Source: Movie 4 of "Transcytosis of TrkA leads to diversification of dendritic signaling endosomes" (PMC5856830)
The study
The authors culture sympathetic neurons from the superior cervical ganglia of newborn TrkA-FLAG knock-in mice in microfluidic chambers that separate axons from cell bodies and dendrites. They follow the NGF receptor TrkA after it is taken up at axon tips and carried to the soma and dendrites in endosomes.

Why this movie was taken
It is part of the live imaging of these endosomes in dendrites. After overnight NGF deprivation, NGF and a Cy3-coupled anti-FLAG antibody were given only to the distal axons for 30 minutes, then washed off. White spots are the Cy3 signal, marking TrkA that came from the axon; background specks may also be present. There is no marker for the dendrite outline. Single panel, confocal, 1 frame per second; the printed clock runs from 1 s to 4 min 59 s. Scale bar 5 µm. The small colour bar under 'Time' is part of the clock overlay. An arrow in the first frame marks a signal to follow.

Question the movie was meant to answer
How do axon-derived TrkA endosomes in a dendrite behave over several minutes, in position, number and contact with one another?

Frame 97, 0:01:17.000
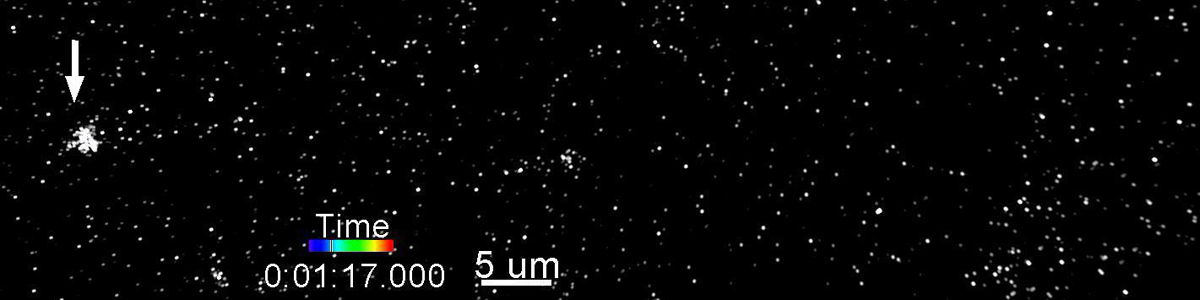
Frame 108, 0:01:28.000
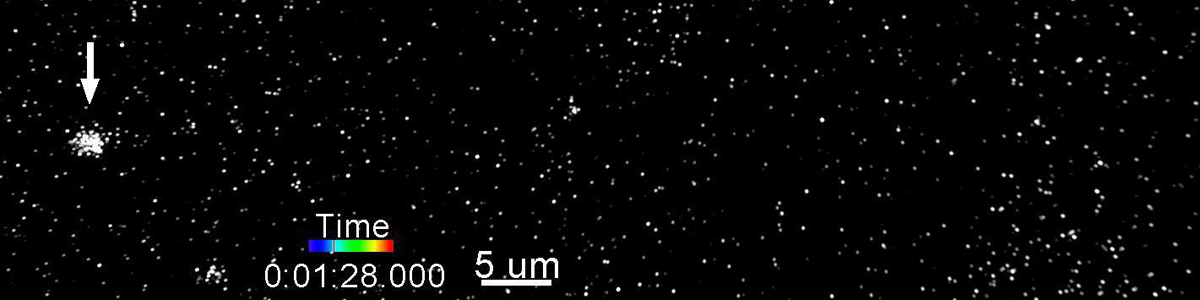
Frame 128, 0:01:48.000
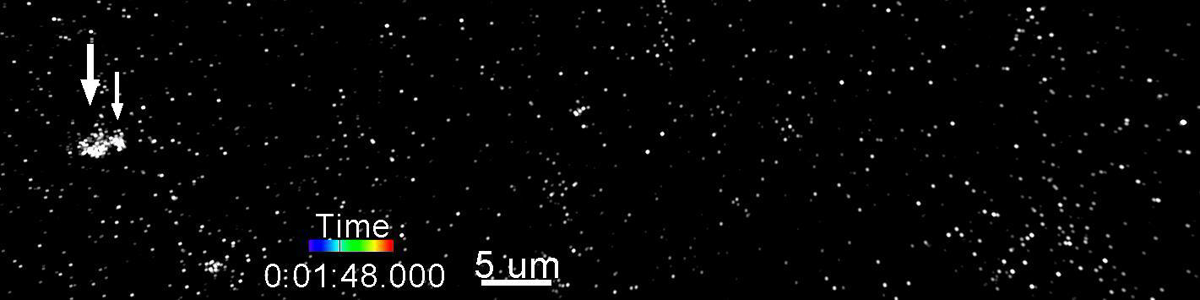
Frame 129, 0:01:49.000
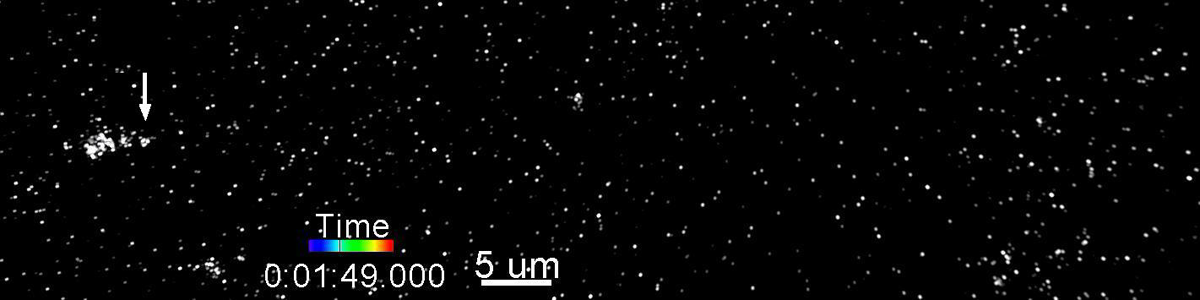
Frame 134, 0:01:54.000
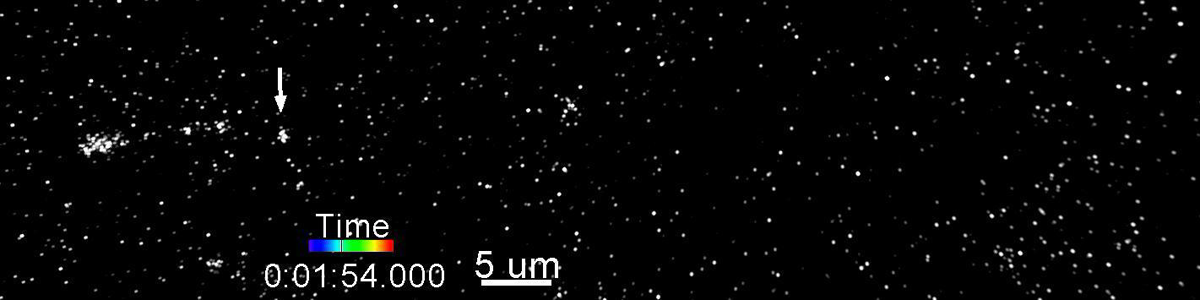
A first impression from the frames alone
Long retention followed by a burst: several TrkA cargoes leave the same cluster within about 20 s. The accumulation releases no resolved cargo for over 100 s. A lobe then separates at 1:48-1:49, and by 2:05 at least three or four distinct cargoes lie along one route while the parent has lost about half its signal. Much of the parent then stays parked, until a second, larger release at 3:57. Independent random motor engagement would more naturally give scattered single departures, so the bunching hints at a shared trigger. That trigger could be loss of a common tether, a track becoming available, or a local signal (inference). One field with two waves cannot exclude chance.

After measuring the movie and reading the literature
Parked receptor cluster empties in a sudden burst
In one movie, a bright cluster of nerve-growth-factor receptors kept its signal for at least 107 seconds, then sent out four or five pieces within about 15 seconds; the authors already describe this, and its cause remains unknown.

What cannot be answered comes first: nothing here tests the cause. The movie has one dye, one tracked accumulation and one burst, and the authors picked it because the burst occurs.

The burst itself is real. For 107 s the arrowed TrkA accumulation holds its signal and sends out nothing the detector can see. At 1:48 a lobe breaks away, and within about 15 s four, perhaps five, carriers leave along one route. The lead runs at about 2 µm/s between pauses, against a dendritic average of 0.67-0.71 µm/s in the paper. The parent loses 57% of its display signal while the route gains signal. Three other spots show no step at the same moments, and no cargo is seen arriving from upstream. At 3:57 one body carries off about 60% of what is left and later divides; this release is larger as a fraction but smaller in amount. The wait before it is less clean than the first: the parent brightens and then dims by about a third with no resolved exit.

The first reader proposed a shared trigger. Bunching is unlikely under uniform independent release (p = 0.002 to 0.026 depending on what is counted), but the calculation is post hoc on one chosen event. The parent stretches as the pieces leave, so they may be parts of one body coming apart, in which case they are not separate decisions. I favour that at about 0.5. My own supporting claim, that the whole parent lurches before each wave, held in only one of two waves on an edge test, and there the residue fell back. Fission, dispersal of packed endosomes, a local trigger and chance all remain open. Interpretation: cannot tell.

No comparable burst appears in the other three movies by eye on kymographs; departures there were not counted.

The paper already reports the event: a stationary endosome that 'suddenly generates multiple small motile vesicles', with stills and a kymograph marking four departures. Its supplementary figures add nothing on timing. What is left is minor: the interval estimate, the second release, and the inference that Fig. 3I shows this same event on a time axis stretched about 2.2-fold, so it is not a second case. The deciding experiment is to record many parked accumulations with a microtubule-tip marker and test their release intervals. Interest is low.

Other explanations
1) Shared trigger apart from mechanical linkage (lost tether, new track, local signal): about 0.25. For: tight bunching. Against: nothing positive is seen. The absence of a step at three other spots excludes only a field-wide trigger, not a local one.
2) Independent departures bunched by chance and by selection of the movie: about 0.2. For: one selected event; single exits from parked spots are seen in Movie 2 (by eye). Against: p = 0.002-0.026 under stated assumptions.
3) Cargoes only passing the cluster: about 0.03. Against: no upstream rise, parent loses 57%. Only about 4-5 µm of upstream path is in view.
4) Focus, bleaching, drift or splice for the burst: about 0.02. Against: flat baseline, tracked exits, no step elsewhere. For the slow fading between waves, dimming remains open.

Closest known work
PMC5856830 (source, opened): nearest; the same event, reported as putative fission. Left as new: only the interval estimate, the second release and the likely axis error in Fig. 3I. PMC5811214 (opened at passages): TrkA multivesicular bodies evolve into single-membrane vesicles in cell bodies; EM, no timing of release in dendrites. PMC9985603 (opened at searched words; only the reference list returned): no bearing found. Abstracts only, not opened: PMC4021352 (motor tension supporting fission), PMC9845747, PMC12459091 (motor-driven endosome or lysosome shape change), PMC7873188 (cargo pausing at microtubule ends).

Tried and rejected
Withdrawn: 'the whole parent lurches before each wave'; edge tracking supports it in 1 of 2 waves, and there the residue falls back. Other centroid shifts without a resolved release also occur, up to 5.6 px at frame 210. Withdrawn: clean second retention (intensity not flat). Rejected: bleaching, focus, drift or passing cargo as the cause of the burst. Rejected: Fig. 3I as a second case. Failed or not useful: a check (out of memory), a check (step-finder caught title fades and passing cargo). Not run: counts of departures in Movies 1-3. Eight literature searches found no test of departure intervals from parked endosomes.

